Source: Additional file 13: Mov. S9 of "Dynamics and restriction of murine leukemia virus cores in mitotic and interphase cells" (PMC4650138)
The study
The authors use live imaging of murine leukemia virus (MLV) particles with fluorescently labelled cores to compare the early steps of infection in interphase cells and in cells held in mitosis by microtubule poisons.

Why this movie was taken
NIH3T3 mouse cells expressing the microtubule-binding marker EMTB-mCherry (red) were treated with nocodazole, which depolymerises microtubules and arrests cells in mitosis, before infection with MLV whose cores carry GFP-p12 (green). DNA was stained with DAPI (blue) to show the chromosomes. Time-lapse imaging was done about 2 h after infection. Single panel, all three colours overlaid. The printed clock, apparently min:s, runs from 00:00 to 03:50 over 30 frames, about 8 s apart (stated rate 0.1 frames per second). Scale bar 10 µm.

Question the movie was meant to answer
Where are the virus cores in drug-treated cells relative to the cell edge and the chromosomes, and how do they move over time?

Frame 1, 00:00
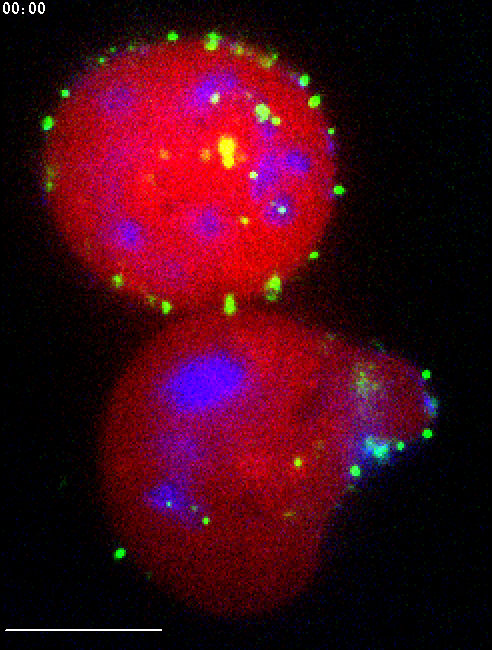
Two rounded NIH3T3 fibroblasts are carrying MLV about 2 h after infection, when cores can be entering the cytoplasm and copying their RNA genome into DNA. MLV normally reaches chromatin only when mitosis dismantles the nuclear envelope, and other work shows that p12 then tethers the viral complex to mitotic chromosomes, also in nocodazole-arrested cells (PMC3531515). Dynein moving along microtubules is a likely way for incoming cores to travel inward. Nocodazole separates these steps by arresting cells in mitosis without microtubule tracks, so the experiment asks where cores can go on their own.

The drug appears to have worked: EMTB-mCherry is diffuse in both cells, with no spindle or filaments. DNA lies in scattered clumps in the upper cell and in separate unequal masses in the lower one, with no metaphase plate, as expected when chromosomes cannot be aligned.

Most GFP-p12 particles ring the upper cell's edge, while the lower cell's collect mainly on its side bulge. GFP-p12 alone cannot tell bound virions from cores that have entered. A few particles lie inside, some overlapping DNA, though overlap in one image does not prove tethering. The large central GFP-p12 focus may be clustered cores or endosomal virus; it lies over bright diffuse EMTB, so the overlap does not mark a microtubule structure.

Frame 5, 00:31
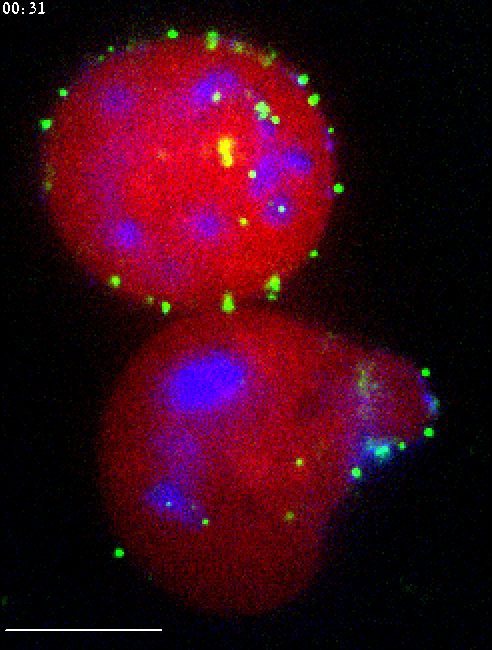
Most MLV particles are held almost in place in both cells, as expected if loss of microtubules has removed their long-range transport. Over 31 s, the GFP-p12 particles at the edges keep their spacing, typically shifting by about 0.1 µm, partly with the cell itself. Dynein cargoes elsewhere can cover about a micrometre per second, so a run would carry a particle several micrometres between frames, and no bright particle leaves its place that way. EMTB still shows no filaments.

The bright internal particles are equally confined, including those overlapping DNA and the large central focus. Free particles of this size would probably wander further, so crowding, membrane compartments or attachment likely restrain them. Chromatin tethering remains possible, but the DNA clumps hardly move either, so shared motion cannot yet test it.

A few faint particles deep in the upper cell are less settled: some fade, and one brightens briefly at about 23 s before disappearing. They probably drift through the focal plane, rather than being destroyed.

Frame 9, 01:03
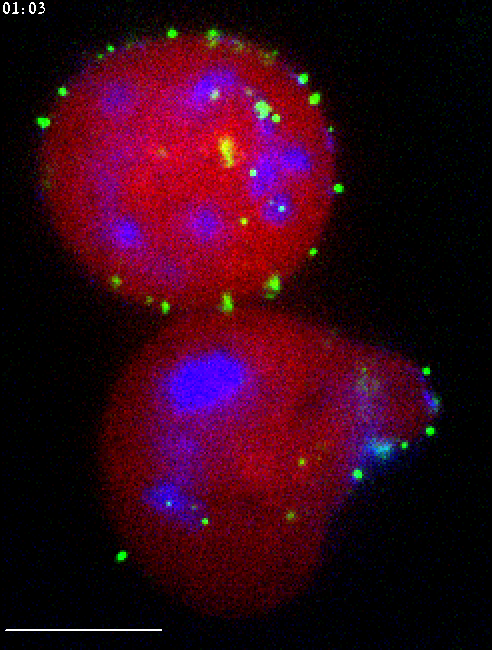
Still without microtubule tracks, the cores make no directed runs in this second half-minute, while the upper cell very slowly widens. Its flank and far edge creep outward by about 0.1-0.3 µm, gradually rather than in a burst, while the opposite edge stays put. The GFP-p12 particles bound on that flank move outward by only about 0.1 µm, so surface movement can carry virus slightly without transport along a track. A fainter particle lower on the flank keeps its place at the rim and dims, which looks like bleaching or a small focal change and should not be read as entry. In other cells, microtubule loss releases GEF-H1, which activates RhoA and cortical contraction; slow cortical reshaping of that kind is plausible, though actin is not labelled and mild swelling would look similar.

Internal particles keep their positions relative to the DNA clumps. A faint companion beside the bright particle on one clump brightens and dims repeatedly without leaving, which suggests small movements through focus within a confined space. Chromatin attachment remains possible but unproven.

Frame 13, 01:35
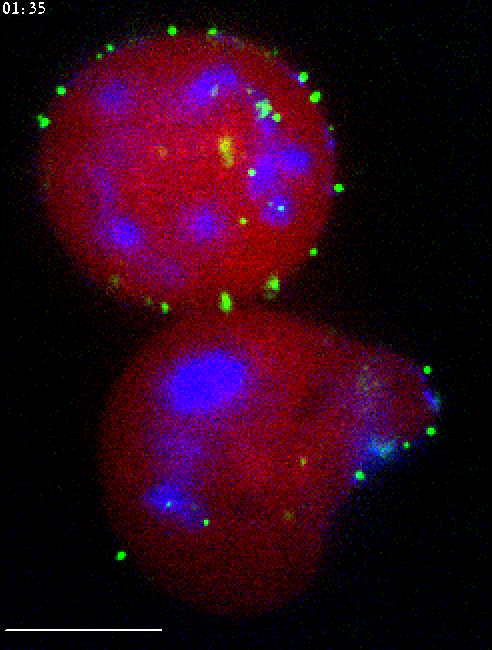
The cores remain confined for a third half-minute, so the lack of long-range transport now looks like a steady state rather than a pause between runs. Bright GFP-p12 particles inside both cells hold their places beside or over the DNA. The pair on one clump in the upper cell keeps its spacing, as expected if both are held by the same structure. In other mitotic cells, cores with a p12 mutation that prevents docking keep moving while normal ones stay put (PMC3531515), which leans toward chromatin tethering. Those cells had not lost their microtubules, however, and the clump here barely moves, so a crowded cytoplasm without transport could still explain the confinement.

The upper cell's far edge, away from its neighbour, creeps outward by about 0.2 µm, carrying its bound virus, while particles near the contact stay put. This is probably slow cortical reshaping. Several diffuse particles fade while sharp ones look unchanged; EMTB has also lost about a third of its signal, so bleaching is the main cause, with small focal changes, rather than core loss.

The central focus is also immobile, as a large cluster or an endosome would be in a cytoplasm without tracks.

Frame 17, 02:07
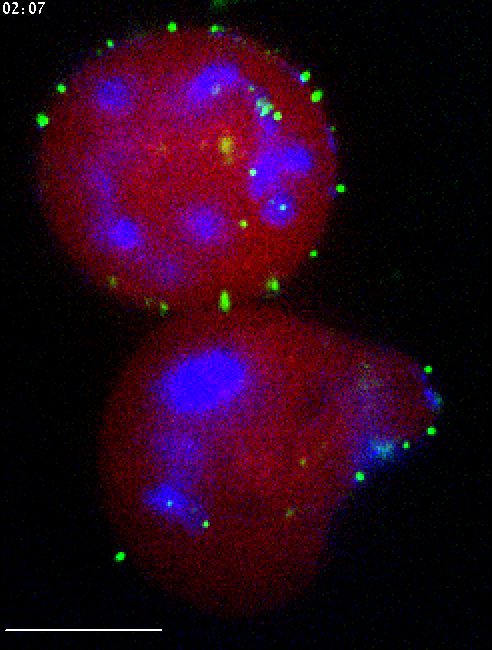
The cores stay confined, and virus in the medium now offers a useful comparison. Blurred GFP-p12 patches appear outside both cells at 01:43 and are gone by 01:51; another appears beyond the upper cell's far edge from 01:59. They are probably unbound virions or small clumps diffusing through focus. A free particle of about 100 nm in water should travel roughly 10 µm in 8 s, so particles that hold their place on the cell edge must be attached.

The upper cell's far edge creeps outward by about another 0.2 µm with its virus, while the contact side hardly moves, continuing the slow cortical reshaping.

Inside that cell, the particle on the rounded DNA clump keeps its place on it, whereas a nearby particle off the DNA drifts about 0.2 µm toward the contact, mostly after 01:51. This slightly favours chromatin attachment, but one small drift could equally reflect local cytoplasmic movement. The central focus dims without moving, consistent with focus or bleaching.

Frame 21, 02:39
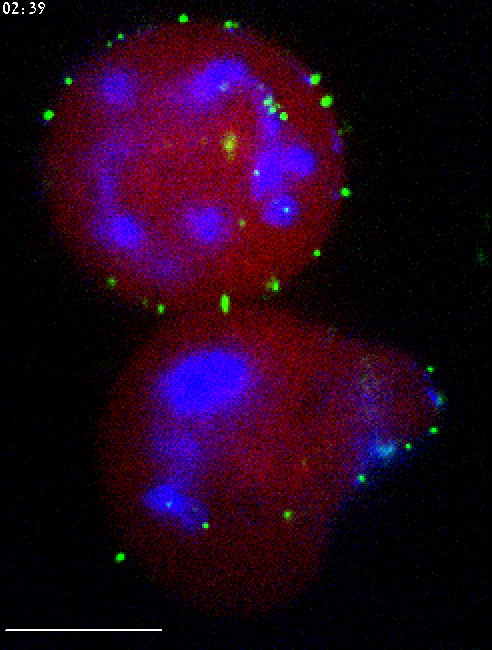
The upper cell is now tilting as a whole over its contact with the neighbour, carrying its virus along. GFP-p12 particles on the far edge travel about 0.9 µm, faster toward the end, while those at the contact shift by about 0.2 µm or less. The flanking particles move in opposite senses along the rim, and the DNA clumps broadly follow, so the cell is turning by about 2° and stretching slightly. The lower cell hardly moves, which rules out simple stage drift. Rounded mitotic cells adhere weakly, so uneven cortical tension probably rocks it. The slow outward creep before this came with almost no turning of the DNA, so it was a separate widening of the cell.

The turn is still too small to test attachment. The particle on the rounded DNA clump moves by roughly 0.3 µm and the nearby off-DNA particle by about 0.1 µm, but both end about 0.15 µm from where a rigid turn of the DNA would put them. The off-DNA particle and the pair's fainter member dim, so focus is also changing. A blurred cluster beside the DNA now resolves into separate particles, probably through the same refocusing. None makes an independent run.

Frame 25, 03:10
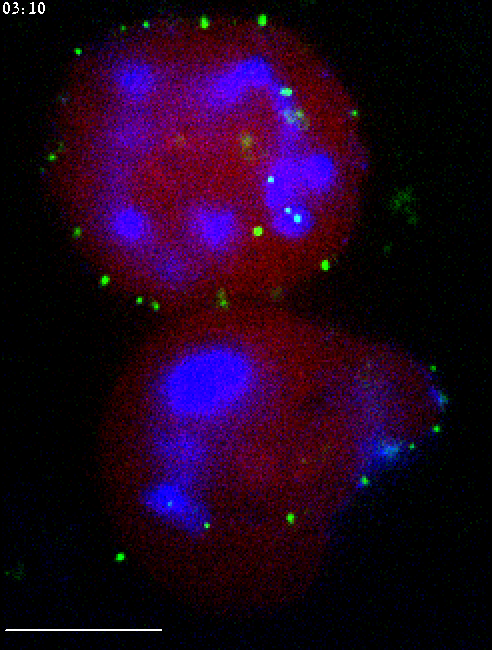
The upper cell completes most of its roll and then slows, carrying its contents almost as a connected unit. Its DNA clumps turn by nearly 6° around the contact with the neighbour, and the cell's profile widens by about a micrometre. The central focus shifts about 1.1 µm in steps that shrink from roughly 0.5 to 0.1 µm, as expected if a brief cortical imbalance or a loosened adhesion is relaxing. The lower cell stays almost still.

This larger turn is a better test of attachment. The GFP-p12 particles over DNA travel about 0.9-1.0 µm yet end within 0.1-0.2 µm of where a rigid turn of the DNA would put them, and the pair on the rounded clump keeps its spacing. The off-DNA particle beside that clump travels about 1.1 µm, ends about 0.4 µm from such a position, and narrows its gap to the clump from about 1.5 to 1 µm. So the particles over DNA behave as if fixed to it. A rim particle nearby follows the turn just as closely, however, so this fits tethering without proving it.

Two bright particles on the outer flank vanish by 02:46 while others sharpen inside and on the opposite rim. The cell has probably also tipped through focus, so these changes are not evidence of entry or core loss.

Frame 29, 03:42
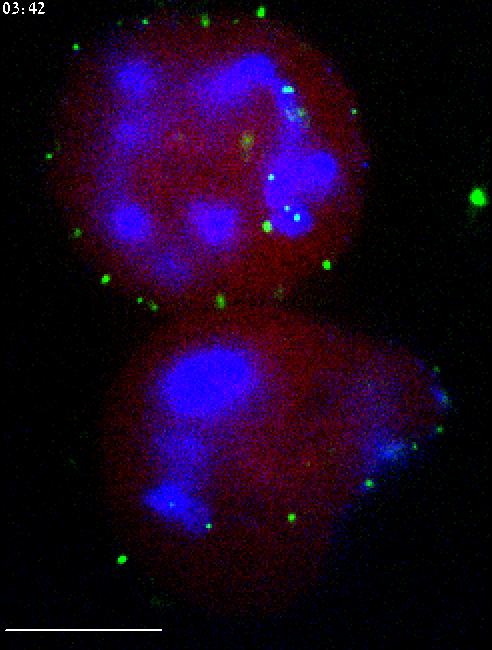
As the upper cell's roll nearly stops, one GFP-p12 particle shows mobility of its own. The DNA clumps and the particles on them move only about 0.1 µm, but the off-DNA particle beside the rounded clump goes on closing the gap, advancing about 0.8 µm to the clump's edge by 03:26. It then shifts about 0.4 µm along that edge by 03:34 and holds there through 03:42. At about 0.1 µm per second or less, with a change of direction, this looks more like confined diffusion or local cytoplasmic flow than motor transport. It is one of the brightest internal particles, so it may be a cluster or a virion in an endosome rather than a single core. Its stay at the edge could be p12 catching chromatin, but it lasts only about 16 s, and contact in one plane may be overlap in depth.

One far-edge particle still moves outward by about 0.5 µm, probably residual surface movement. Outside, a diffuse GFP-p12 patch meets the upper cell's rim at 03:18 and is gone by 03:26, so proximity did not lead to visible binding.

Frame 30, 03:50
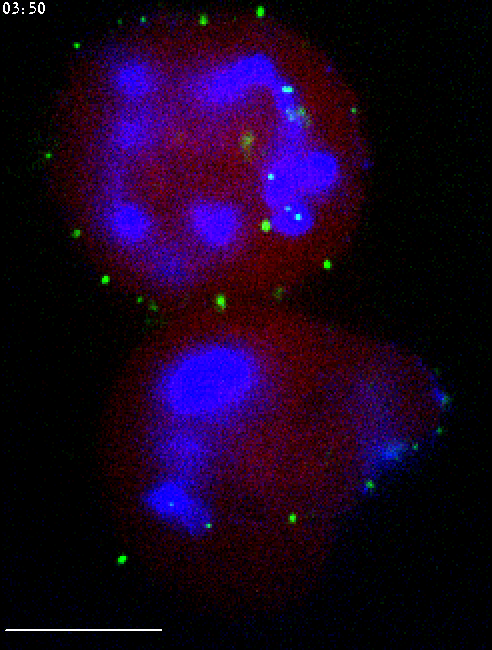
The upper cell has essentially come to rest and its particles are again confined: rim virus, DNA clumps and the central focus shift by no more than about 0.2 µm. The mobile particle stays beside the rounded clump, extending its stay at the edge to about 24 s. It does not move onto the DNA or shift clearly in step with it, so chromatin capture remains unproven. The pair on that clump still keeps its spacing, as tethering would predict.

Outside, a bright GFP-p12 body present at 03:42 has gone by 03:50, probably an unbound virion clump drifting out of focus, while virus on the cell edges stays put.

By the end, EMTB still shows no spindle and the DNA remains scattered. Many particles remain at the edges, with a few inside or overlapping DNA, and none has made a sustained inward run. That fits a need for microtubules in long-range transport, but proving it requires cells with intact microtubules for comparison.

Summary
MLV normally needs mitosis to reach chromatin, and incoming cores probably travel inward along microtubules. Nocodazole has removed those tracks: EMTB-mCherry stays diffuse, with no spindle, and the DNA lies in scattered masses. From 00:00 to about 02:07, most GFP-p12 particles hold their places at the cell edges, inside or over DNA, while blurred virions outside come and go. The upper cell's surface creeps slowly outward.

From about 02:07 to 03:10 the upper cell tilts by about 7° over its contact with the neighbour, carrying rim virus, DNA and internal particles about 1 µm. In the main part of this turn, particles over DNA end within 0.1-0.2 µm of where a rigid turn of the DNA would put them. One off-DNA particle departs by about 0.4 µm and moves a further 0.8 µm to the edge of a rounded DNA clump by 03:26. It then slides along that edge and remains beside it at 03:50. The pair on that clump keeps its spacing at about 0.7-0.9 µm, which fits tethering, but a nearby rim particle follows the turn as closely, so it is not proof. EMTB falls to about a third, probably from bleaching. DAPI on chromatin rises, as if dye were still loading, so the apparent growth of the clumps is not chromatin change. Focal shifts make particle appearances and losses unreliable. No particle makes a sustained directed run.

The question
The movie answers partly. Position is fairly clear: at 00:00 most particles ring the upper cell and gather on the lower cell's bulge, fewer lie inside, and several overlap DNA. Many are still peripheral at 03:50. Motion is also fairly clear: between 00:00 and 02:07 displacements are mostly a few tenths of a micrometre, and the larger shifts at 02:39 and 03:10 are mainly the cell moving. The exception is the particle that approaches the clump from 02:46 and reaches its edge by 03:26. The authors caption the movie as docking to chromosomes, and earlier work found docking in nocodazole-arrested cells and continued movement of p12-mutant cores in mitotic cells (PMC3531515). The particles over DNA fit that, but GFP-p12 cannot separate bound virions from entered cores, one plane cannot prove attachment, and there is no mutant here. Without untreated cells the movie cannot show that microtubule loss causes the confinement. The study's interphase movie points that way: over half a minute, particles over the microtubule network move a median of about 0.7 µm, against about 0.35 µm outside that cell and 0.2 µm here. It differs in cell line and cycle stage, and its crowded field makes tracking less certain.

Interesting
1. The DNA masses are smooth and rounded, and the mobile particle stops at the edge of one. Some could be micronuclei formed after slippage out of mitosis, with new envelopes excluding cores; in a companion movie of a mitotic cell, chromosomes appear as irregular dark bars. Confidence is low, because blur and saturated DAPI also smooth outlines, and it would qualify my mitotic reading. Lamin and phospho-histone H3 staining would test it.

2. The lower cell, which I called almost still, slowly extends its bulge: virus on its flank moves outward by roughly 0.8-1.3 µm between 00:00 and 03:50 while the main DNA mass shifts little more than 0.1 µm. Its total profile does not grow, which favours reshaping over swelling. The upper profile grows by about 4% before the tilt and 14% in all, though tilt contributes. Cortical contraction or light-induced swelling could drive these. The bulge movement is fairly certain, its cause is not. Z-stacks, ROCK inhibition and lower light would separate them.

3. DAPI-positive patches coincide with GFP-p12 on the lower cell's bulge throughout, and smaller DAPI spots dot the upper cell's rim, some beside virus and some without it. Many equally bright GFP-p12 particles have no DAPI, so this is not signal leaking between channels. The bulge patch does not brighten while chromatin does, which slightly favours external DNA stuck to virus clusters over displaced chromatin. Overlap is clear, origin is not. DNase treatment before imaging and a histone marker would distinguish them.

